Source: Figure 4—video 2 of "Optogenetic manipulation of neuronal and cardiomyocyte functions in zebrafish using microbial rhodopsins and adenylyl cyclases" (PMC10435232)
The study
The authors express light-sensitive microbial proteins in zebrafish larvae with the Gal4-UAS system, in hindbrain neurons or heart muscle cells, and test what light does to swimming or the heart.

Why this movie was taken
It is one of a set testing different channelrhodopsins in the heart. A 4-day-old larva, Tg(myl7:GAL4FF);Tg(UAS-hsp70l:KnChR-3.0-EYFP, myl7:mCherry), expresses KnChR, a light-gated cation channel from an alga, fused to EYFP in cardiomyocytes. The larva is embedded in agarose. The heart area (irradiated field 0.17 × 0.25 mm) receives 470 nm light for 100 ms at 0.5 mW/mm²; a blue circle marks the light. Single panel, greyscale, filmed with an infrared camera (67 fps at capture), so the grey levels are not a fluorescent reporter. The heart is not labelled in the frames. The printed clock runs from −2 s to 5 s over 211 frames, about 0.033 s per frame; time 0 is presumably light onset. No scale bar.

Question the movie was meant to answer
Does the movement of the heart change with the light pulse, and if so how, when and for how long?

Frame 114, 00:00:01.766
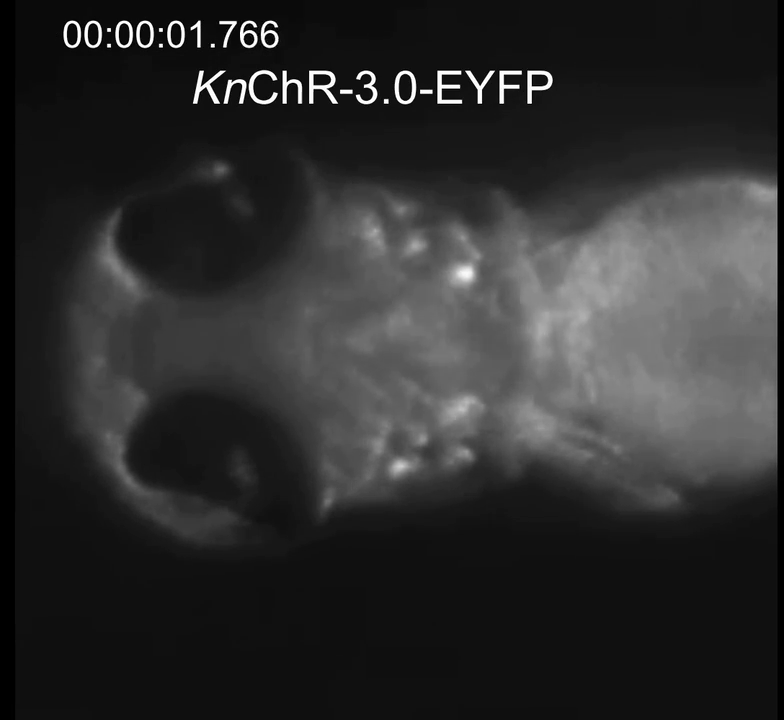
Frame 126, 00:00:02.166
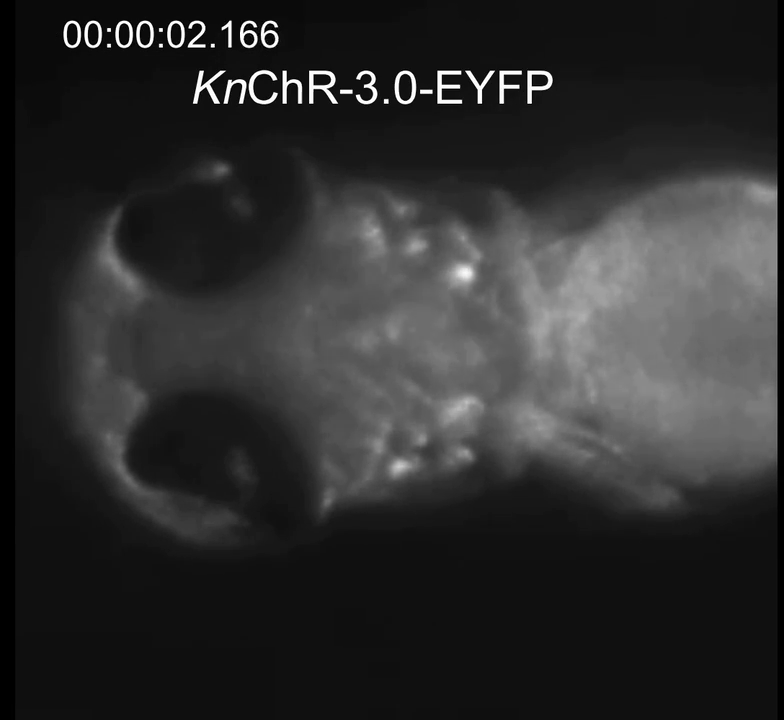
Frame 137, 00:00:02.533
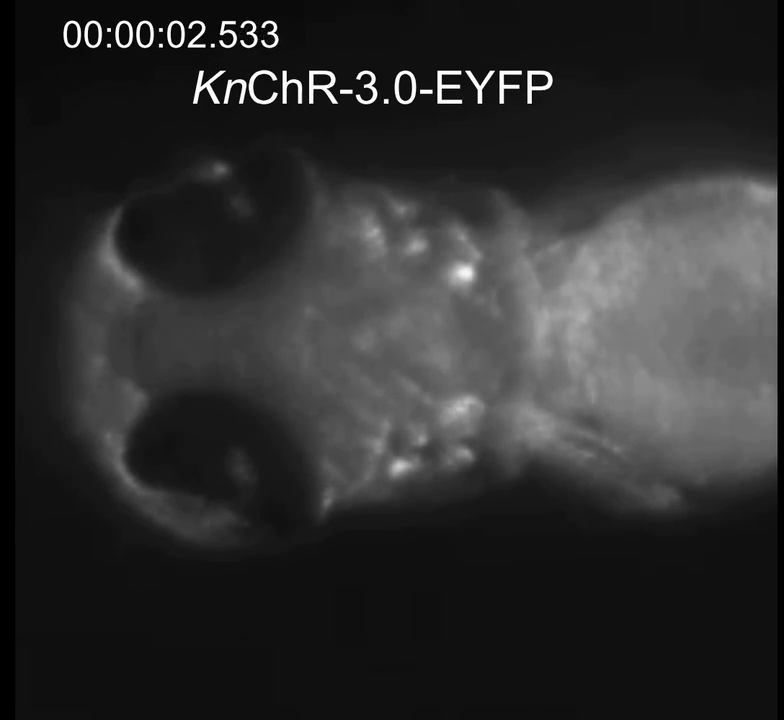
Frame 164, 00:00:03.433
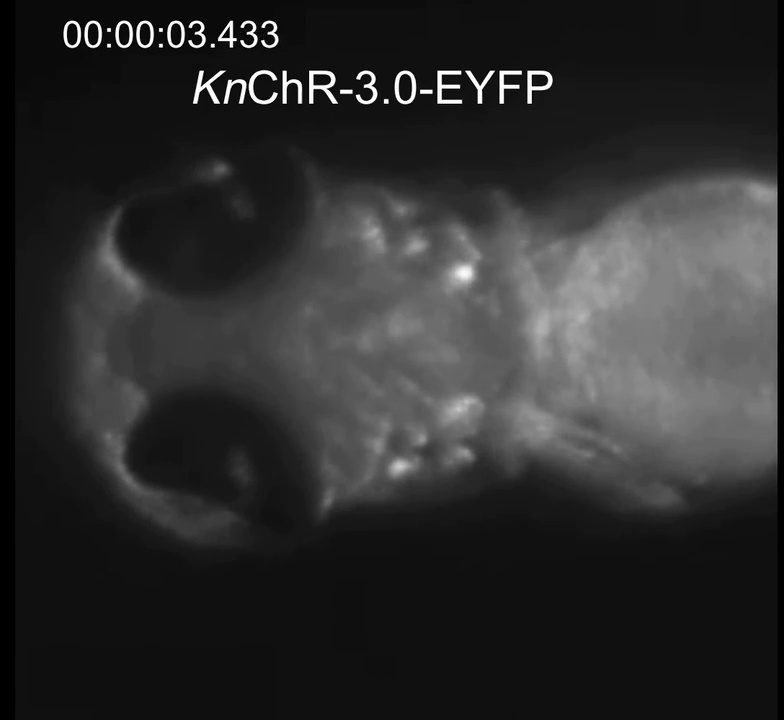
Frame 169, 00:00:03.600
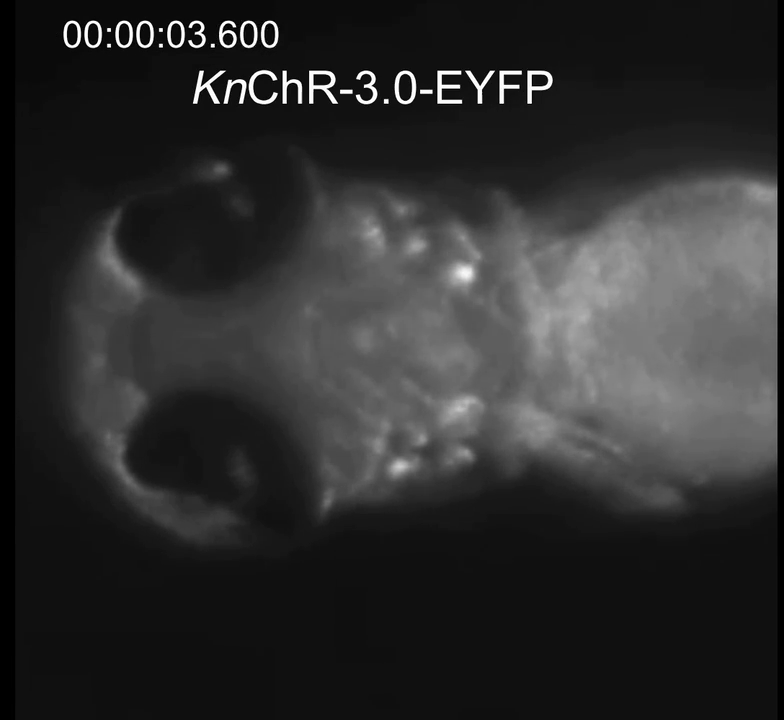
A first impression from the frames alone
A second lapse in beating about 2.5 s after the pulse, after rhythm had already returned. Seen (frame-by-frame notes): head-side tissue shows no full beat from about 2.5 to 3.05 s, while yolk-side tissue makes only weak, partial movements. Full beats return abruptly at 3.1 s. The light has been off for about 2.4 s, so simple decay of the channel current predicts steady improvement, not a late relapse. Inference: possible causes are a conduction block after fast atrial beats, pacemaker suppression after fast firing, or disturbed calcium handling after the long depolarisation. This is one event in one larva, and the contact sheets alone sample it too coarsely to re-time it.

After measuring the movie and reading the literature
Restarted fish heart briefly drops beats again
In one trial in one fish larva, about 2.5 seconds after a light pulse had stopped the heart and beating had returned, the head-side heart tissue missed two expected beats while nearby tissue made one strong and one weaker movement; why is untested.

What is missing comes first. This is one lapse in one trial of one larva. There is no repeat KnChR movie, no chamber label, and no voltage or calcium record, so the cause is untested. The 24-trial average in Figure 4C shows no dip at this delay, which goes against a regular effect.

The lapse itself is real in the pixels. After the arrest, head-side heart tissue brightens sharply at frames 105, 113.5, 121.5 and 129.5, then not until 153.5, and afterwards about every 8.9 frames. The biggest one-frame rise in the gap is 1.6 grey levels against 4.7 or more in neighbouring beats, and a second patch agrees. Static structures hold still, no frames repeat, and the encoder key frame at 153 brings no jump.

The reader's description needs one correction. The yolk-side tissue is not merely weak: at 135.7 it makes one of its largest movements, which the head side does not follow. A weaker movement at 145.2 is also not followed. Both exceed anything in 296 patches away from the heart. Of 15 yolk-side movements after light, 12 accompany a head-side beat and 3 do not; the third, at 97.6, falls in the first recovery.

Two missed beats during a fast rhythm suggest tissue that failed to follow its pacemaker. I give this 40%. The return lies 0.23 frame from the schedule set by the four earlier beats, but would be 2.6 frames off with the later period. Yolk-side and head-side changes are almost simultaneous, so they may be two sides of one movement rather than two chambers. The yolk-side patch hardly moves with beats before light, and the 145.2 movement is diffuse. The second miss follows a long interval, which simple rate-dependent failure does not explain. Contraction or filling failure, a pacemaker reset and spontaneous irregularity all remain open. The last is helped by a weak beat before the light marker and reduced beats near 11 s in the published trace.

Four clear movies of other channels stay regular after resumption. The source paper appears to plot this very trial in Figure 4B, gap included, but the passages read time only the first resumption. Optogenetic conduction block in zebrafish is known. What is left as new is a late, post-recovery instance, counted once. The next step is to look for it in the authors' other 23 trials.

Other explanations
1. Contraction or filling failure with intact conduction (calcium load or mechanics), about 28%. For: paper reports raised GCaMP and contraction with KnChR; small slow H bumps at 138-148. Against: abrupt full beat at 154. 
2. Spontaneous irregularity of this larva, about 15%. For: weak beat before the marker; two reduced peaks near 10.7-11.1 s in Fig. 4B. Against: no other full gap in that roughly 27 s trace apart from the arrest. 
3. Pacemaker pause or an early beat with reset, about 12%. For: early yolk-side movement at 135.7; longer intervals afterwards; schedule match not unique. Against: yolk-side movement at 145.2, if it is a beat. 
4. Local focus shift or compression, about 5%. Against: registration, key-frame and patch-noise checks. 
Residual channel current alone is disfavoured, since four full beats had returned, but could contribute to 1 or to the leading inference.

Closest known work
Nearest opened: PMC8733579 (review, passages). It summarises Arrenberg et al. 2010: halorhodopsin light on the atrioventricular canal of zebrafish embryos gave atrioventricular block graded by light, and ChR2 pulses paced 4-dpf hearts at 2.7-4.7 Hz. Same: optogenetic loss of conduction in larval zebrafish. Left as new: dropped head-side beats about 2.4 s after a brief depolarising pulse, after beats had returned, n = 1. Arrenberg not opened. 
PMC10435232 (source, opened): plots the gap, does not describe it. 
PMC6304430 (passages): GtACR1 arrests cardiomyocytes by depolarisation; off time constants up to 271 ms; passages show no late lapse. 
Not opened, openings seen in search only: PMC10435233, PMC9054908, PMC10969970.

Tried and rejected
Duplicate frames and encoder freezing; whole-body drift or defocus; noise as the source of the yolk-side movements (296 patches): all rejected. Naming atrium and ventricle from onset lags: failed. Lower-body band as control in the template test: unclean, it scored high on the beats used for the template. ChrimsonR intervals: detector missed beats before light, not used. Exact return on the old schedule as proof of an unreset pacemaker: weakened, since it fails with the later period. A general channelrhodopsin effect: not supported (0 of 4 clear movies).

